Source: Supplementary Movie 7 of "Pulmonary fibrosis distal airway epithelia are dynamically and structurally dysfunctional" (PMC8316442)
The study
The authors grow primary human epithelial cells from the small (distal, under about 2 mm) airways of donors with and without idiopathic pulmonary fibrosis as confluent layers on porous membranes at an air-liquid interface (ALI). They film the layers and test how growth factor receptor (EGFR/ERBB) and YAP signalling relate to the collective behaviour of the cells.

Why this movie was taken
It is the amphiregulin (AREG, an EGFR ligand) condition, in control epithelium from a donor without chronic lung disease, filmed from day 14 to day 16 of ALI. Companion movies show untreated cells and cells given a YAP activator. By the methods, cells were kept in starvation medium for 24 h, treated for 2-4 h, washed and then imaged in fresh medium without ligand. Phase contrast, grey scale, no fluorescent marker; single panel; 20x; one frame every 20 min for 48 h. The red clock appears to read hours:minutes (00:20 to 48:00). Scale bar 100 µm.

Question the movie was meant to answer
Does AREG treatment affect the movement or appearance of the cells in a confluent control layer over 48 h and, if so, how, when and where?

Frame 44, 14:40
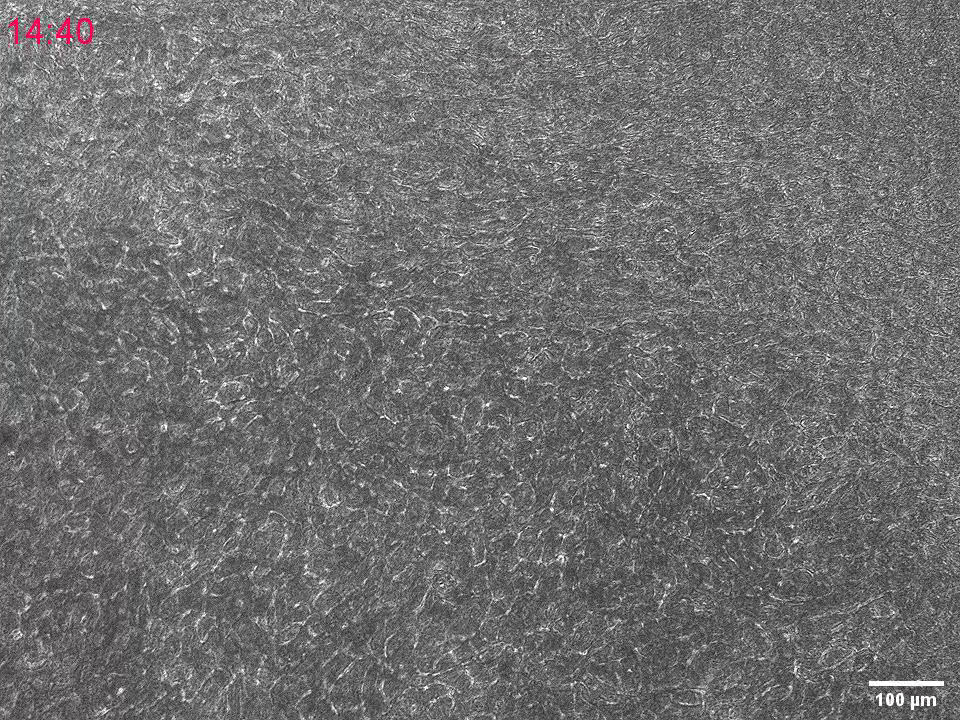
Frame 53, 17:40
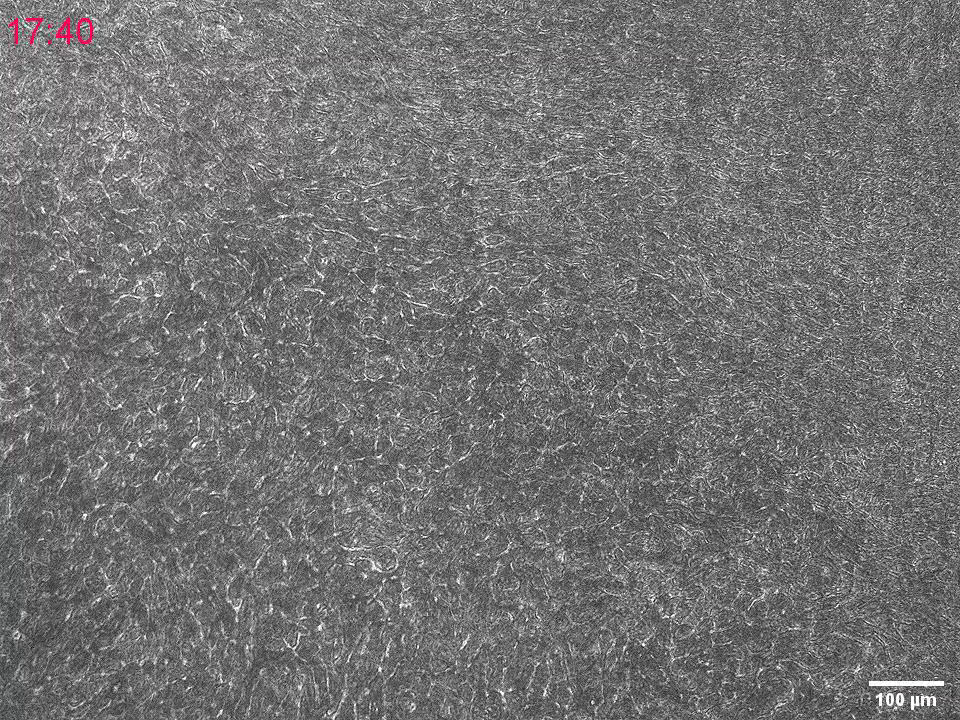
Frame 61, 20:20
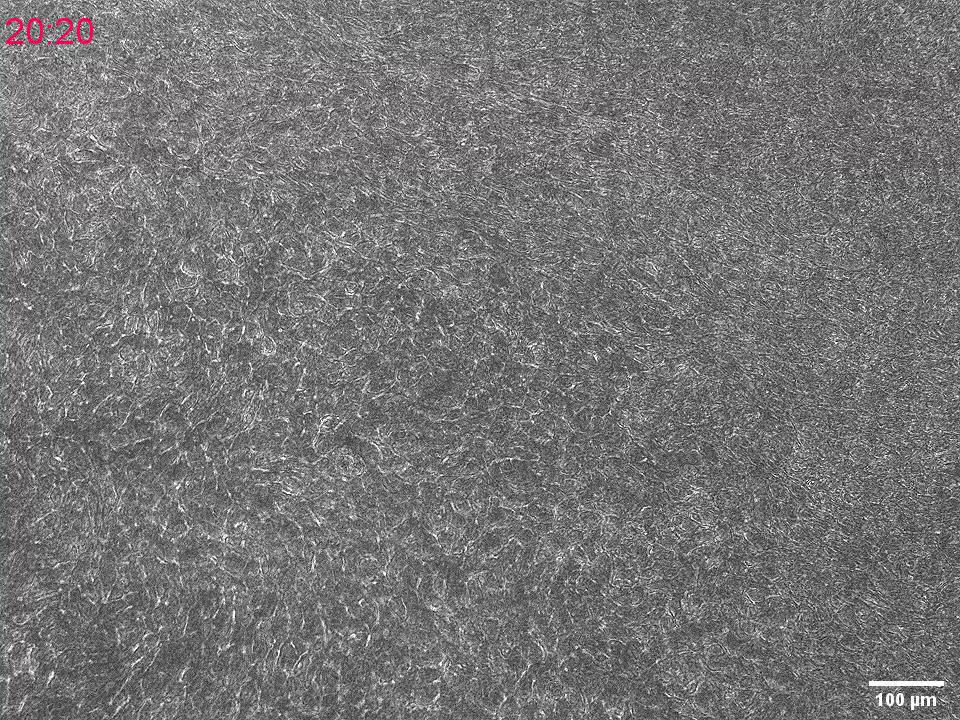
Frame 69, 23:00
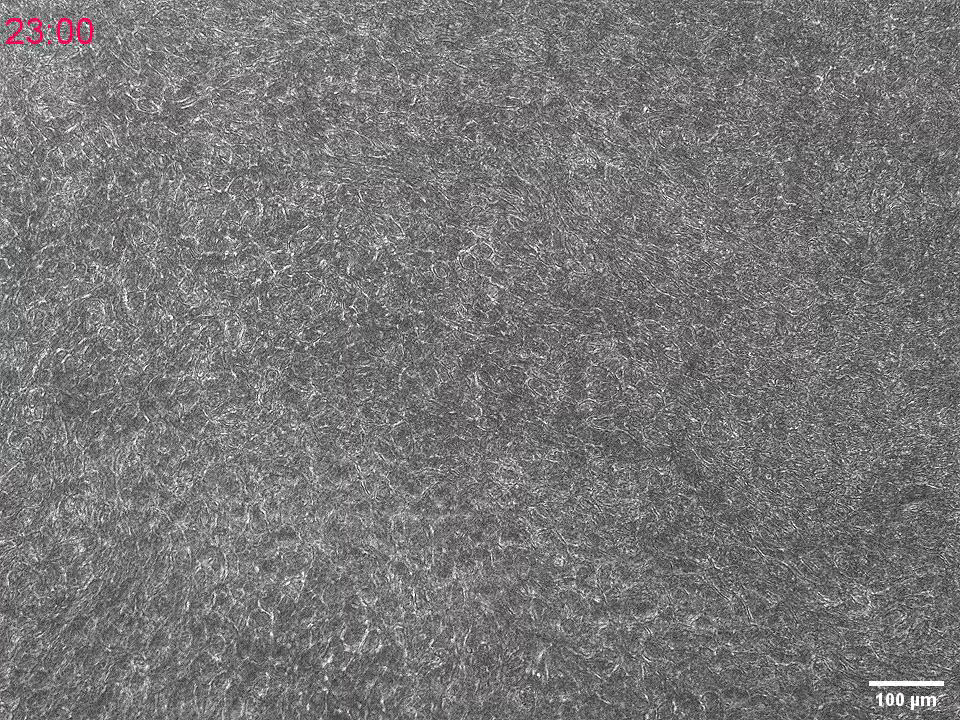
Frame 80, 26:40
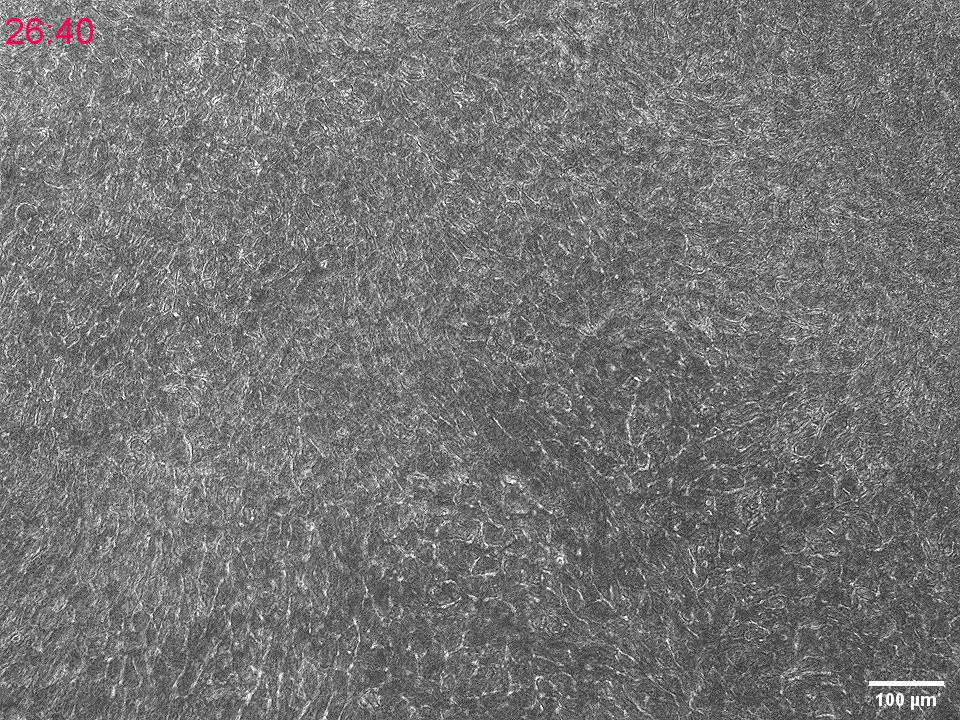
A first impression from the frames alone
Two equally fast, equally coherent flow states differ in cell alignment. Seen (notes): at 12:20-15:00 and again at 44:00-48:00 nearly all cells share a heading at about 60 µm/h. In the first episode they are weakly aligned and often stand across the path; in the last, left-hand cells are slender, strongly aligned and lie close to it. Alignment roughly doubles between 23:00 and 30:00 and stays high through later reversals. Inference: speed and shared heading do not set shape order. The sheet may have moved to a more elongated, nematic state during the diverging episode and kept it, a form of mechanical memory or a slow EGFR/YAP-driven change in shape. A change in focal level could inflate the difference.

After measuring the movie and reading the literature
Same fast flow, but later cells line up
In one film of a stimulated airway cell sheet, the cells flow equally fast and equally together early and late but are lined up about 1.6 times more strongly late; in all three moving films, how cells line up follows the stretch of the sheet over the preceding hours.

A sheet of airway cells treated with amphiregulin flows as one body twice, at 12-16 h and again at 44-48 h. The first reader saw the cells lined up only the second time. In this one well that is right. Speed is 57-58 then 59-61 µm/h, and nearly all tissue shares one heading both times (polar order 0.97-0.98). Local alignment is 0.13 then 0.22. On the left it doubles, and cells turn from across their path to along it; on the right the gain is small. Blur, noise and texture scale do not account for it.

So here speed and common heading do not set alignment. Two other moving films also gain or lose alignment with little change in speed; three still films stay flat.

What does set it? A sheet moving as a block does not stretch its cells; one whose parts separate does. I followed each patch back along the flow and added up its stretch. Carried alignment plus 6 h of stretch explains 54-64% of alignment in 3 of 3 moving films, and a rule learned on two films predicts the third as well. Turning the stretch axis by 45°, or using another film's stretch, removes most or all of the dependence; a mirror image keeps some. Alignment follows stretch more than it precedes it, in all three. Here it rises at 26-32 h, when the sheet is pulled apart along the axis the cells then take up. Patches in the last episode had been stretched no more in 6 h than in the first, but brought almost three times more alignment. 'Mechanical memory' thus fits in a modest sense, about 10 h. Cause is untested: nothing was perturbed.

Three results count against a full account. The common rule predicts 0.14, not 0.20, for the last episode. Alignment gained per unit stretch rises late in both treated control wells; the IPF well may rise too, so no difference is shown. And only 14-23% of the tissue near the end was in view at 26.7 h, so that cells 'kept' their state is seen for the view, not for tracked cells. A slow change in the cells may add to the memory, but the paper's aspect ratios peak at 24 h and fall by 48 h.

The paper reports motion and elongation; I found no orientation order or strain in the parts read. Growing structural packs in unjammed airway layers are published (PMC7542457), and flow-driven alignment is modelled (PMC11459176). This is a real, measured case of a known kind.

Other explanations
1. A slow biological change added to strain memory: about 35% as a contributor, under 15% as sole cause. For: gain a rises early to late in 2 of 2 treated control wells (AREG 0.32 to 0.47, difference 5-95% 0.11 to 0.23; XMU 0.31 to 0.56, 0.13 to 0.38; also noise-corrected). Against: IPF rises too (0.40 to 0.50, -0.05 to 0.20), and its interval overlaps both, so a difference from IPF is not shown. In strain-matched bins AREG is already 0.51 at 8-14 h (XMU 0.31-0.34 before 24 h, 0.68-0.85 after). Memory (beta) does not differ. The paper's AREG aspect ratio is about 2.15 at 12 h, 2.25 at 24 h, 2.0 at 48 h (Fig. 2k), against simply longer cells late.
2. Other tissue moving into view: likely a contributor (77-86% of the tissue at frames 137-143 was outside the frame at 26.7 h). It weakens the word 'kept' but is compatible with strain memory.
3. Focus, noise, border contrast: under 5% for the whole effect; could affect the gain change.
4. Alignment drives flow: less likely, as order follows strain more than it precedes it in 3 of 3 movies; XMU's 0.32 after leaves room for some.
5. Stage drift: unlikely; still movies read 0.2-4.5 µm/h, and AREG headings diverge within one frame.

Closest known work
Nearest: PMC7542457 (opened, passages). Compressed primary bronchial ALI layers unjam, elongate and align; structural packs grow from 45 cells at 24 h to 237 at 72 h while dynamic packs level off from 48 h. So late growth of shape order, partly separate from motion order, is known. Left as new: matched-speed episodes in one live sheet, and measured dependence of order on strain history, in AREG, XMU and IPF distal layers.
PMC11459176 (opened, passages): simulations in which shearing cell flow deforms and aligns cells, at a rate proportional to local shear rate. Same mechanism; no airway experiment.
PMC11059169 (opened, passages): cell shape and contractile stress axes misalign in confluent layers. Different pair of variables.
PMC10151827 (opened, passages): basal cells elongate before apical cells and stress fibres align by 48 h in unjammed airway layers; a possible basis for a rising gain, untested here.
Not opened: PMC9165505, PMC12518141 (endothelial alignment). A paper on migrating monolayers as Maxwell liquids, recalled from memory, was not returned by the search, so the mechanism may be even better documented than shown here.

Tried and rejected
Focus or noise as the whole cause. Change of texture scale. Permanent one-way state: not required, IPF order rises and falls. Constant strain gain: not adequate for AREG and XMU. Longer memory late: not supported, beta differences include zero or, in XMU, lean shorter. IPF differing from treated controls in gain change: not shown, my first draft said too much. Order preceding strain: weaker than the reverse. Relaxation after flow stops: not testable, inhibitor movies still from the start. The larger R2 in checks used time-smoothed order; the unsmoothed values in a check are the safer ones.

